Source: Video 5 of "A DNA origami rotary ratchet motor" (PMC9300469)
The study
The authors build nanoscale rotors from DNA origami and test how the arm moves with and without an external electric field. A pedestal fixed to a glass coverslip carries a triangular platform with three obstacles and a 550 nm rotor arm on a central pivot. No cells are involved.

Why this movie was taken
It is part of a set varying the frequency of an alternating (AC) square-wave field applied along one fixed axis through electrodes in the liquid chamber. One rotor is filmed by TIRF microscopy; the bright spot is fluorescent dye at the rotor arm tip. Left: raw video, with the field state printed at top left (off, then 100, 10, 5 and 1 Hz) and a yellow cross at the tracked tip position. Right: cumulative angular displacement of the arm (degrees, ×10^4) against frame number; dashed lines appear to mark field changes. Acquired at 250 frames per second, 16,000 frames, 64 s in total; the caption says every second frame was exported. No scale bar. The caption does not say which rotation direction is negative.

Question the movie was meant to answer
Does the frequency of the AC field affect how the rotor arm moves, and if so, how?

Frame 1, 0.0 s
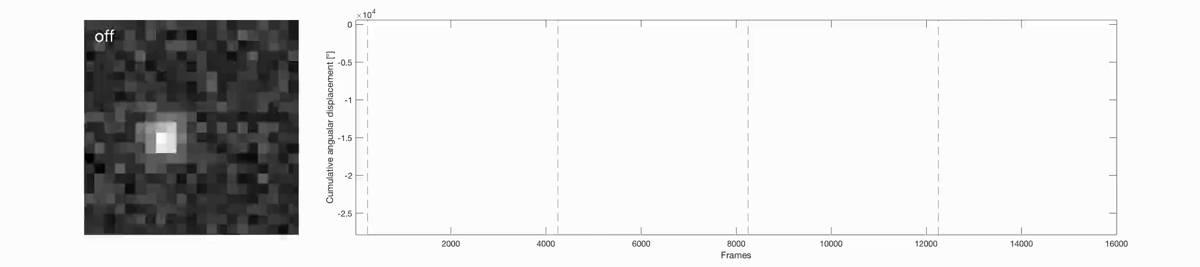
The system is a single DNA origami rotor: a pedestal glued to the glass holds a triangular platform, and a stiff 550 nm arm turns on a pivot at its centre. Three obstacles on the platform probably act as energy barriers, so the arm should dwell in the gaps between them until a thermal kick carries it over. With no field, Brownian collisions with water are the only drive, and at equilibrium they cannot yield sustained rotation in one direction, however asymmetric the barriers are.

DNA is negatively charged, so a field along one fixed axis pulls on the arm, and reversing the field reverses the pull. Such a field favours neither rotation sense by itself; directed turning would require the rotor's own asymmetry to rectify the alternating push, as in a ratchet. Stepping from 100 to 1 Hz tests whether that depends on how long each push lasts relative to the arm's own relaxation and barrier crossing.

Here the field is off and the displacement trace is still empty. The dyes at the arm tip form one compact spot, which gives the arm's present orientation; the pivot and obstacles are unlabelled. One frame cannot show whether the arm is dwelling or fluctuating.

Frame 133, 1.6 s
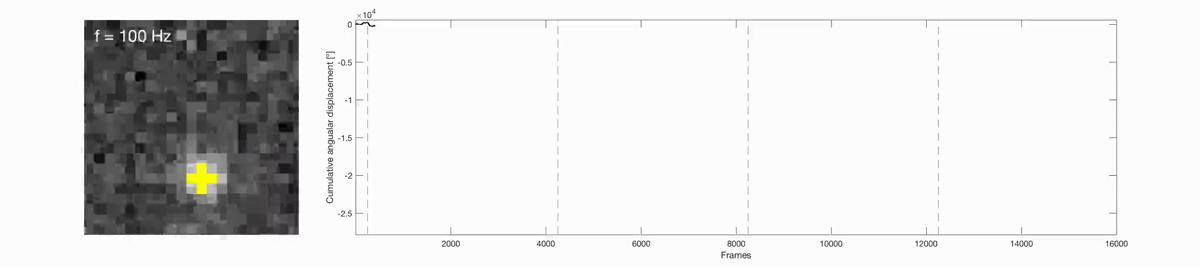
With the field off for the first second, the arm diffuses about its pivot under thermal kicks alone. Its tip stays near one orientation for about 0.3 s, then appears at others around the pivot, so any barriers set by the obstacles are low enough to cross within a fraction of a second. The cumulative trace only wanders slightly upward, as a free-running Brownian rotor can over such a short time.

At about 1 s the 100 Hz field comes on, pushing the charged arm one way and then the other every 5 ms. The tip keeps changing orientation, and at 1.3 s its spot is smeared, probably because the arm swings during one exposure; a similar, weaker smear before switch-on means this is not specific to the field. The trace now turns down and dips just below zero. That could be the start of rectified rotation, but the drop is only a few hundred degrees, too little to separate from diffusion.

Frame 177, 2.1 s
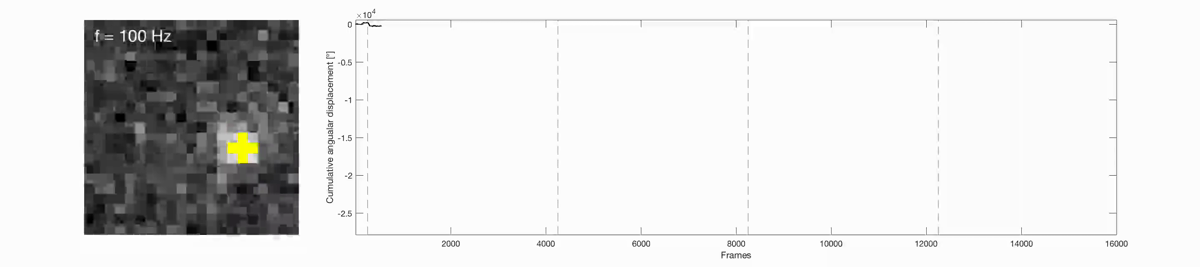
The arm is now moving back and forth without accumulating turns. Its tip leaves one orientation, reaches a second about a quarter-turn or less away, returns to the first by 1.9 s, then goes back and stays close to the second through 2.1 s. The cumulative trace levels off just below zero, so the downturn after switch-on has not continued, which weakens the idea that it marked the start of directed rotation.

This reversibility suggests that the arm either crosses and recrosses one obstacle or swings widely within one gap; with the obstacles unlabelled, the frames cannot say which. Each 5 ms push may be too short to carry the arm far before the field reverses, leaving thermal motion dominant, but half a second is too brief to exclude a slow drift. The views shown are many field cycles apart, so no single swing can be tied to a particular push.

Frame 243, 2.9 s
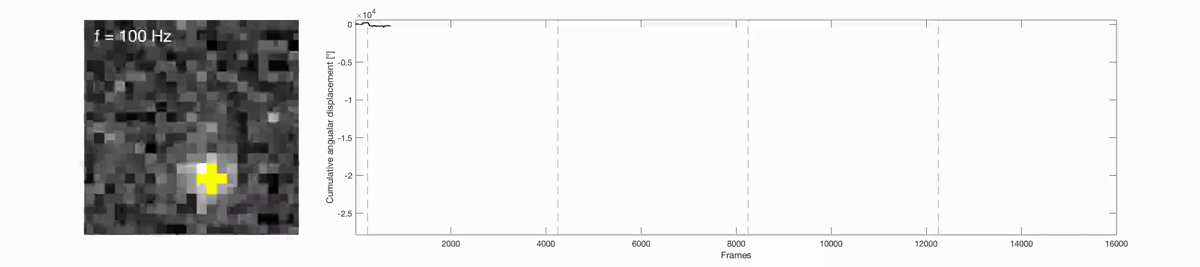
The arm keeps fluctuating at 100 Hz without building up turns. Its tip stays mostly within one sector around the pivot, taking several orientations there rather than two fixed ones, which weakens the earlier picture of hopping between two positions and fits broad wandering within one shallow energy well. At 2.4 s the tip makes a larger excursion, probably a quarter-turn or more, and is back in the sector by 2.5 s. That may be a crossing into a neighbouring well followed by a return, though the unmarked pivot and obstacles leave this open.

The cumulative trace stays flat just below zero, so forward and backward movements cancel to within about one turn over this 0.8 s, which spans some 80 field cycles. Any rectification at this frequency must therefore be weak so far. Probably each 5 ms push reverses before the arm can be carried over a barrier, but the field's strength here is unknown, and a weak push would look the same.

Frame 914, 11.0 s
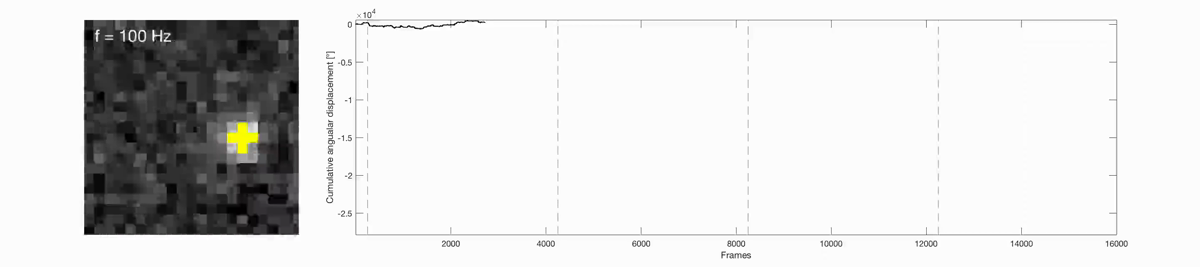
The arm now makes full turns in both directions at 100 Hz, and these largely cancel, as expected of a random walk rather than a motor. The cumulative trace sinks to roughly -600° by about 5.6 s, then climbs through zero to a few hundred degrees above it by about 10 s, where it flattens. That climb is a net gain of some three turns in about 4 s. The wander over the first, field-off second suggests that diffusion alone could produce an excursion of this size, though one short baseline is a rough guide.

The tip appears on opposite sides of the pivot, so the confinement to one sector that I described earlier was only a brief dwell, and the arm does cross between wells. The downward drift reverses after about 460 field cycles, which argues against a steady bias in the early downward direction. Probably each 5 ms push is undone before it biases a barrier crossing, leaving thermal kicks in charge; a weak bias remains possible.

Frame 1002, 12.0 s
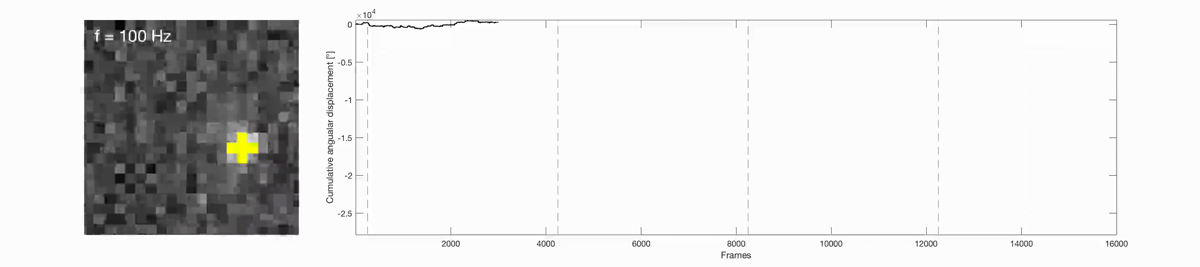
The arm dwells in one sector about its pivot and makes no net turn, although the 100 Hz field reverses through about 100 cycles in this second. Its tip shifts only slightly between views, with no lasting change of orientation, and the cumulative trace stays level a few hundred degrees above zero. The earlier climb has therefore stalled, which fits an undirected random walk better than a motor turning steadily upward.

The arm is probably rattling within one well between obstacles, with each 5 ms push undone before it can help a barrier crossing. The field may also hold the arm near a preferred orientation, but a purely thermal dwell would look the same. On this scale the trace would show a net full turn but could hide smaller swings, so rectification at 100 Hz remains undetected rather than excluded.

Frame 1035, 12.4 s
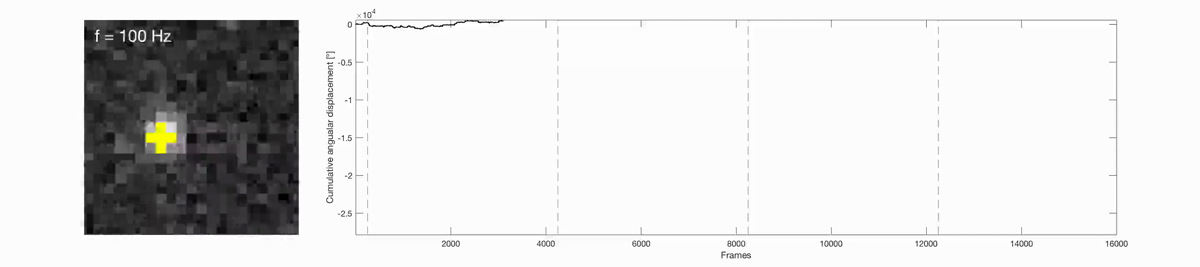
The arm breaks out of its dwell and settles on about the opposite side of the pivot, the kind of sudden escape expected when thermal kicks carry it over a barrier. The tip makes this change of roughly half a turn within 0.1 s, about ten field cycles. It swings partway round by 12.2 s, returns by 12.3 s and is still there at 12.4 s. The cumulative trace ticks up only slightly, by about one turn or less, so this escape adds little net rotation.

A long wait followed by a quick move and a new dwell supports separate wells between the obstacles. The 12.2 s excursion could be a crossing and recrossing or a wide swing within one well. The two dwell orientations lie nearly opposite each other, so the field might favour both ends of its axis, but that axis is not shown. A single upward step does not reveal rectification at 100 Hz.

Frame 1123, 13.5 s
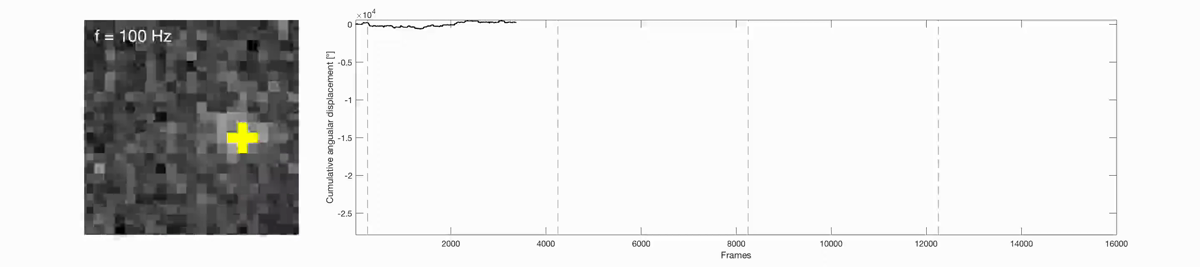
The arm leaves its last position within 0.2 s and then wanders over the opposite half of its circle, so the stop at 12.4 s was brief and I was wrong to say the arm had settled there. By 12.6 s the tip is about half a turn away. It then appears to one side of that orientation at 12.8 s, well to the other side by 13.0 s (probably a swing of about a third of a turn), and works back, with a reversal, by 13.5 s.

The cumulative trace stays nearly level over some 110 field cycles, so these moves cancel to within about one turn. The tip also visits several in-between orientations, which weakens the idea of two favoured ends along the field axis. The swing between 12.8 and 13.0 s may cross an obstacle, but the views lie many cycles apart and miss its path. Thermal wandering still explains the motion, and 100 Hz shows no clear rectification.

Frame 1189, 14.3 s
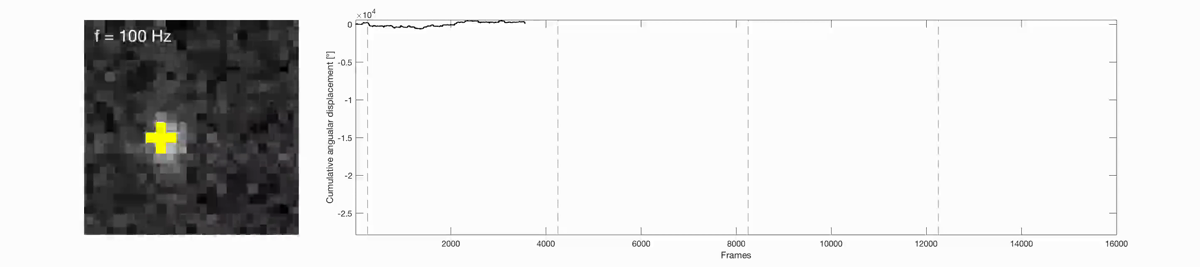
The arm works its way about half a turn around the pivot in 0.8 s, hesitating and backing up on the way, as a thermally driven arm would on a bumpy energy landscape. Its tip starts toward a new sector by 13.6 s and slips partway back by 13.8 s. It then stays near one intermediate orientation from 13.9 to 14.1 s, and by 14.3 s it appears about opposite its start.

That pause of roughly 0.2 s followed by a quick departure fits a brief dwell between obstacles and then a barrier crossing, though the views cannot exclude chance wandering that returned to the same place. The cumulative trace dips only slightly at the end, consistent with less than one net turn.

About 80 field cycles pass meanwhile, so even if each push helped a little, the gain per cycle would be a few degrees at most. One such passage does not distinguish weak rectification from diffusion at 100 Hz.

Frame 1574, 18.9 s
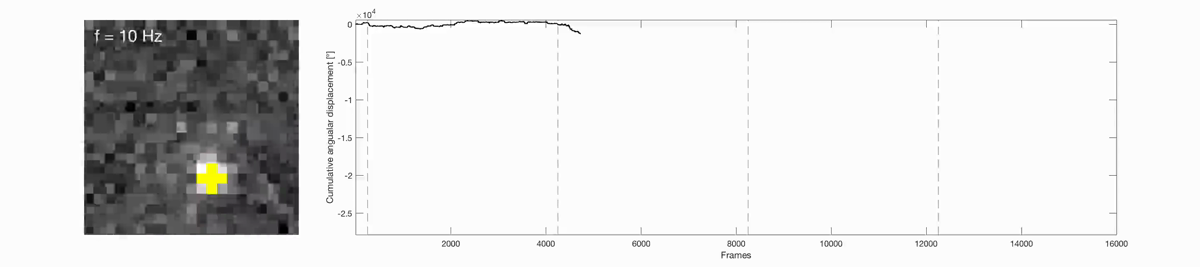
Slowing the field to 10 Hz at about 17 s is followed by the arm accumulating turns in one direction, the first sign that it may be acting as a ratchet. Until then the 100 Hz run had changed little: the tip appeared on opposite sides of the pivot, and after some 1,600 cycles the net displacement was within about a turn of zero. The trace stays near zero at 17.4 s, then falls to roughly -1,200° by 18.9 s, a loss of some three to four turns. That is faster than any earlier drift and passes the previous low of about -600°.

The field now also sets where the arm points. Seen every 0.11 s, just longer than one field cycle, the tip keeps to one side of the pivot at about 17.1-17.6 s, to the other at 17.7-18.2 s and to the first again at 18.3-18.7 s. Because each view falls slightly later in the cycle, this slow alternation is what an arm changing sides with every reversal would show.

Each push now lasts 50 ms instead of 5 ms, probably long enough to carry the arm toward or over a barrier before reversal. Uneven barriers could then make one direction easier. Less than 2 s of descent could still be an unusually large random excursion.

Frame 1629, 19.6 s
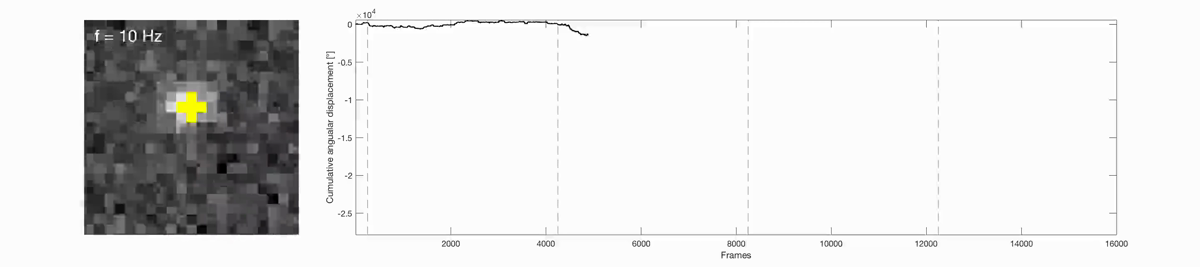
The arm keeps its 10 Hz losses but gains on them more slowly, as a noisy ratchet would if some of its swings gain nothing. The cumulative trace slips only a further 100-300° over about seven field cycles, to roughly -1,500°, after losing several turns in the preceding 1.5 s.

The tip starts on one side of the pivot, lies about a quarter-turn away from 19.0 to 19.2 s, and is roughly opposite its start by 19.4 s. This slow passage is probably not one real half-turn with pauses. The views come about every 0.11 s and the field repeats every 0.10 s, so each shows the arm slightly later in its cycle, and an arm that swings from side to side within every cycle would appear to creep around in just this way. Dwells between obstacles therefore cannot be read from these views.

The slowdown argues against a fixed advance per cycle: the arm can swing with the field and yet gain little, probably because many outward swings are retraced. The trace has not recovered as a random excursion might, so rectification remains likely, not proven.

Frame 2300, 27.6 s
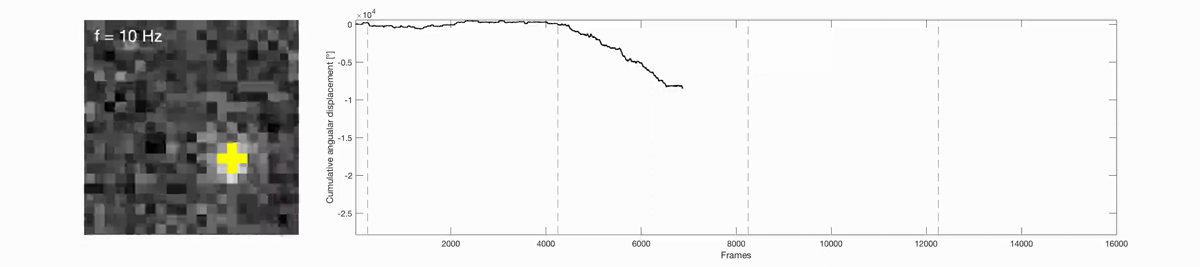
The arm is now turning persistently in the negative sense at 10 Hz, strong evidence that the rotor rectifies a field that only reverses along one axis. The cumulative trace falls from about -1,500° to -8,200° by 26.3 s, some 18 to 19 net turns, whereas 16 s at 100 Hz left it within about two turns of zero. Diffusion no longer plausibly explains the descent, which settles the doubt in my last note.

The field drives the arm throughout: lined up on the 0.1 s cycle, the tip lies mainly on one side of the pivot during one push and mainly on another during the opposite push. The mean gain is roughly 100° per cycle. Probably some cycles carry the arm a full turn and others carry it out and back; in a related origami rotor with two opposite wells, the top speed is one turn per cycle, and idle cycles lower it (PMC11066961).

Progress is uneven: the descent slows near 22 s and again near 23.5 s, then stops from about 26.3 to 27.6 s. Through that stall, some 13 cycles, the tip still changes sides with the field. The arm is therefore not trapped in a well; its swings go on, but each is undone by the next.

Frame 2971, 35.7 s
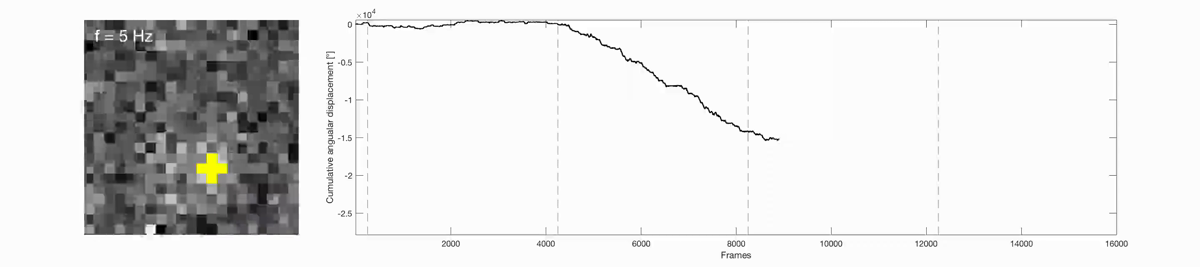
The rotor still turns in the negative sense, but accumulates turns more slowly after the field drops to 5 Hz at about 33 s. Before that, it breaks out of its stall and loses about 5,800° in 5.4 s, bringing the 10 Hz total to some 39 turns over about 160 cycles, or nearly 90° per cycle.

At 5 Hz the arm visibly follows the field. From 33.0 to 33.8 s its tip appears on alternate sides of the pivot in views about 0.1 s apart, the length of one push, and it mostly keeps to this timing through 35.7 s. The trace slips only from about -14,200° to -15,300° in 2.7 s, nearly levelling off after 34.4 s. That is less than half the 10 Hz average speed, yet roughly 80° per cycle.

Doubling each push to 100 ms has therefore not clearly increased the gain, even though the arm has time to reach the other side. It makes these swings but keeps few turns, so most of them probably run out and back over the same arc. A chance stall like the one at 10 Hz could also lower this short sample.

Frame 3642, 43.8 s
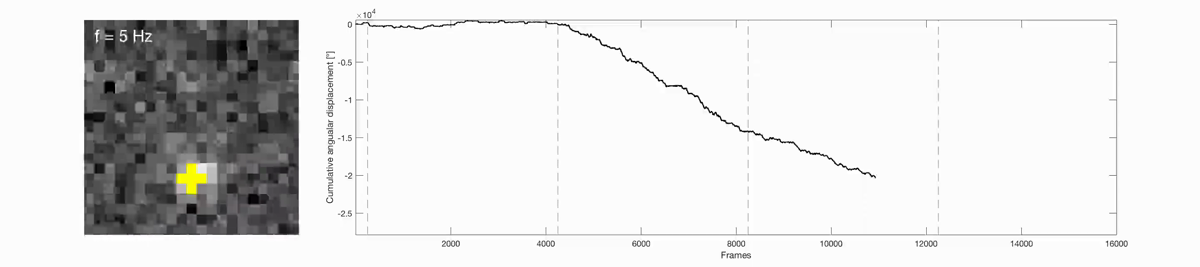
The rotor keeps turning in the negative sense at 5 Hz, so a slower push-and-return still drives rectified rotation, but with fewer turns per second than at 10 Hz. The cumulative trace falls from about -15,300° to -20,300° in 8.1 s, some 14 net turns. My earlier figure of less than half the 10 Hz speed was too low, because that short sample included a stall: over the whole 5 Hz run so far the speed is nearer two-thirds.

The gain is now roughly 110° per field cycle, against nearly 90° at 10 Hz. The arm stays in step with the field, its tip lying mainly in one sector during one push and in another, at least a third of a turn away, during the opposite push. A longer push probably lets more of these swings reach the far side, where the arm waits for the next reversal. A gain well below one turn per cycle then means that only some cycles carry the arm right round, while the others bring it back the way it went.

The descent alternates quick drops with near-pauses, which fits such a mixture of productive and idle cycles.

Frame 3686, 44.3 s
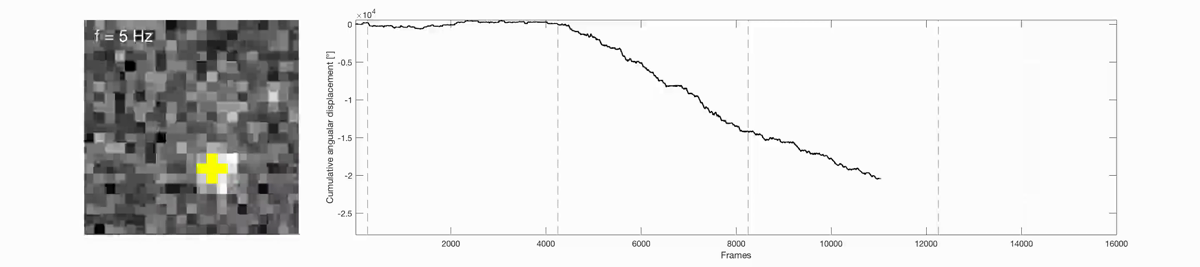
The arm swings back and forth between two neighbouring orientations in time with the 5 Hz field, which reverses every 100 ms. Its tip appears in one sector at 43.8 s, in a second by 43.9 s, back near the first at 44.0 s, in the second again at 44.1 s, and near the first from 44.2 to 44.3 s. The two sectors lie roughly a sixth to a quarter of a turn apart.

The cumulative trace drops by only about 200° over these two and a half cycles, mostly at the start, then stays nearly level. The later swings therefore largely undo one another. Probably each push carries the arm to one side and the next returns it without a net barrier crossing. These are what idle cycles look like: the arm answers every reversal yet gains no turn. The field's polarity is not shown, so which push drives which swing is unknown, but the timing is the one the arm has kept since the change to 5 Hz.

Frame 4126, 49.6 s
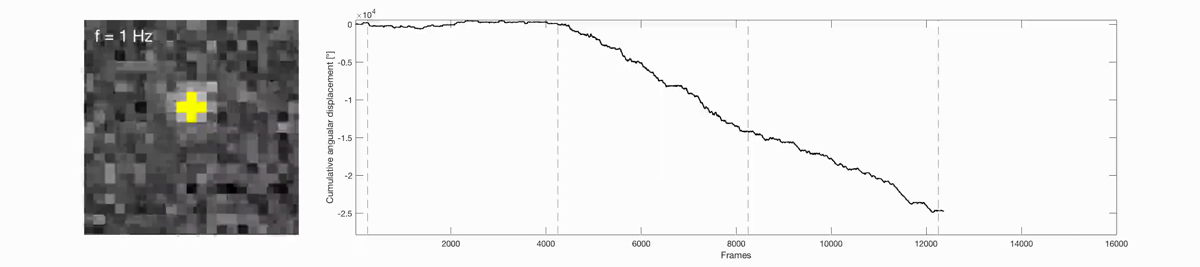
The rotor makes its fastest run so far at 5 Hz, then stalls, runs again and stalls. The cumulative trace falls about 2,300° from roughly 45.3 to 46.6 s, stays level for about 1.2 s, then loses another 1,100-1,300° by 48.6 s.

In both runs the arm gains roughly 320-360° per field cycle, close to one full turn. Lined up on the field cycle, the tip in the first run passes right around the pivot: from its sector during one push, across the far side near the reversal, to its sector during the opposite push, and on around the remaining arc. Opposite pushes thus each carry the arm roughly half a turn in the same sense. In the stall the tip first stays in one half of its circle for about 0.6 s, several pushes long, then swings from side to side again without gain before the next run. The 5 Hz total is some 30 turns in 80 cycles, about 130° per cycle, an average of such full turns and idle cycles. Average speed is about three-quarters of that at 10 Hz.

The field drops to 1 Hz near 49 s, and the trace is level afterward. Less than one full cycle has passed, and the trace was already flattening, so this cannot yet be attributed to the new frequency.

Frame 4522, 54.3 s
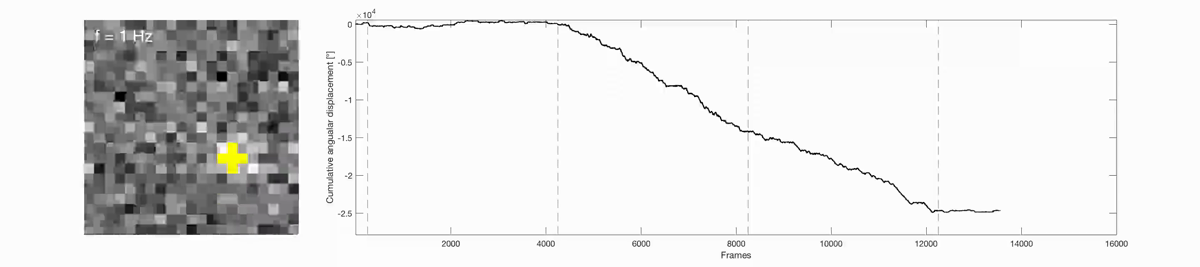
The rotor has stopped accumulating turns at 1 Hz, and its arm no longer follows the field. The cumulative trace stays near -24,700°, changing by no more than about 200° over nearly five field cycles.

Each push now lasts 500 ms, five times as long as the pushes that swung the arm at 5 Hz. Yet the tip stays in one half of its circle for about 2 s (50.1-52.1 s), then in the opposite half for about 1.5 s (52.2-53.7 s), and only then crosses back, so each dwell outlasts several field reversals. The arm is not jammed: it shifts within each dwell and crosses quickly between them. Its two dwell orientations are nearly opposite, close to those it favoured at 100 Hz and away from those the 5 Hz field imposed, so they probably reflect wells in the rotor itself.

An arm that answers a 100 ms push should move early in a 500 ms push of the same strength. The force on it is therefore probably weak or short-lived at 1 Hz, leaving thermal kicks in charge; ions gathering at the electrodes could weaken a slow field, but nothing here measures that. A change in the rotor would look similar, and the sample is still short.

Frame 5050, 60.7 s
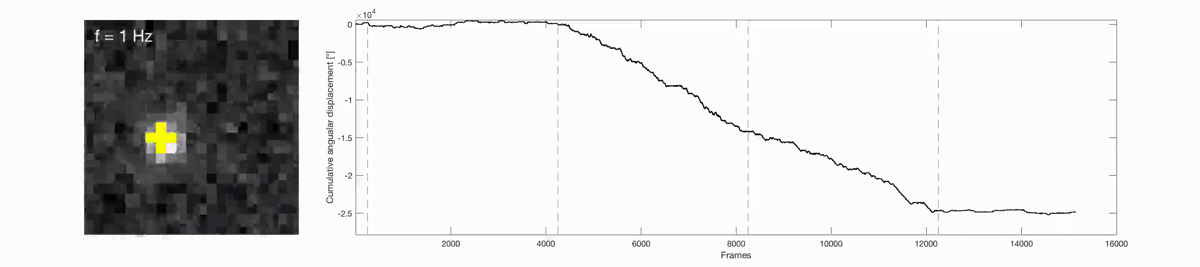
At 1 Hz the arm mostly sits in one well and crosses out of it only occasionally, without regard to the field, so the plateau now looks like a real loss of drive. The tip stays on one side of the pivot from before 54.3 to about 56.3 s, makes a brief visit to the opposite side near 56.5 s, stays on the first side to about 58.2 s, makes another brief visit, and returns until about 60.2 s before crossing again. Its long dwells last about 1.6 to 2.5 s, through several reversals, whereas a driven arm would change sides every 500 ms.

The cumulative trace rises slightly by about 56 s, drops some 500° by about 58.5 s, then recovers part of this by 60.7 s, like slips of a turn or so in both senses. Over nearly 12 field cycles at this frequency the net loss is only about 200-300°, roughly 20-25° per cycle, against about 130° at 5 Hz. The stall is now about twice as long as the longest earlier one per cycle passed.

Long waits, quick crossings and slips both ways are what thermal hopping between two opposite wells would give. The arm still diffuses freely, so it is probably the push that is missing rather than the mobility.

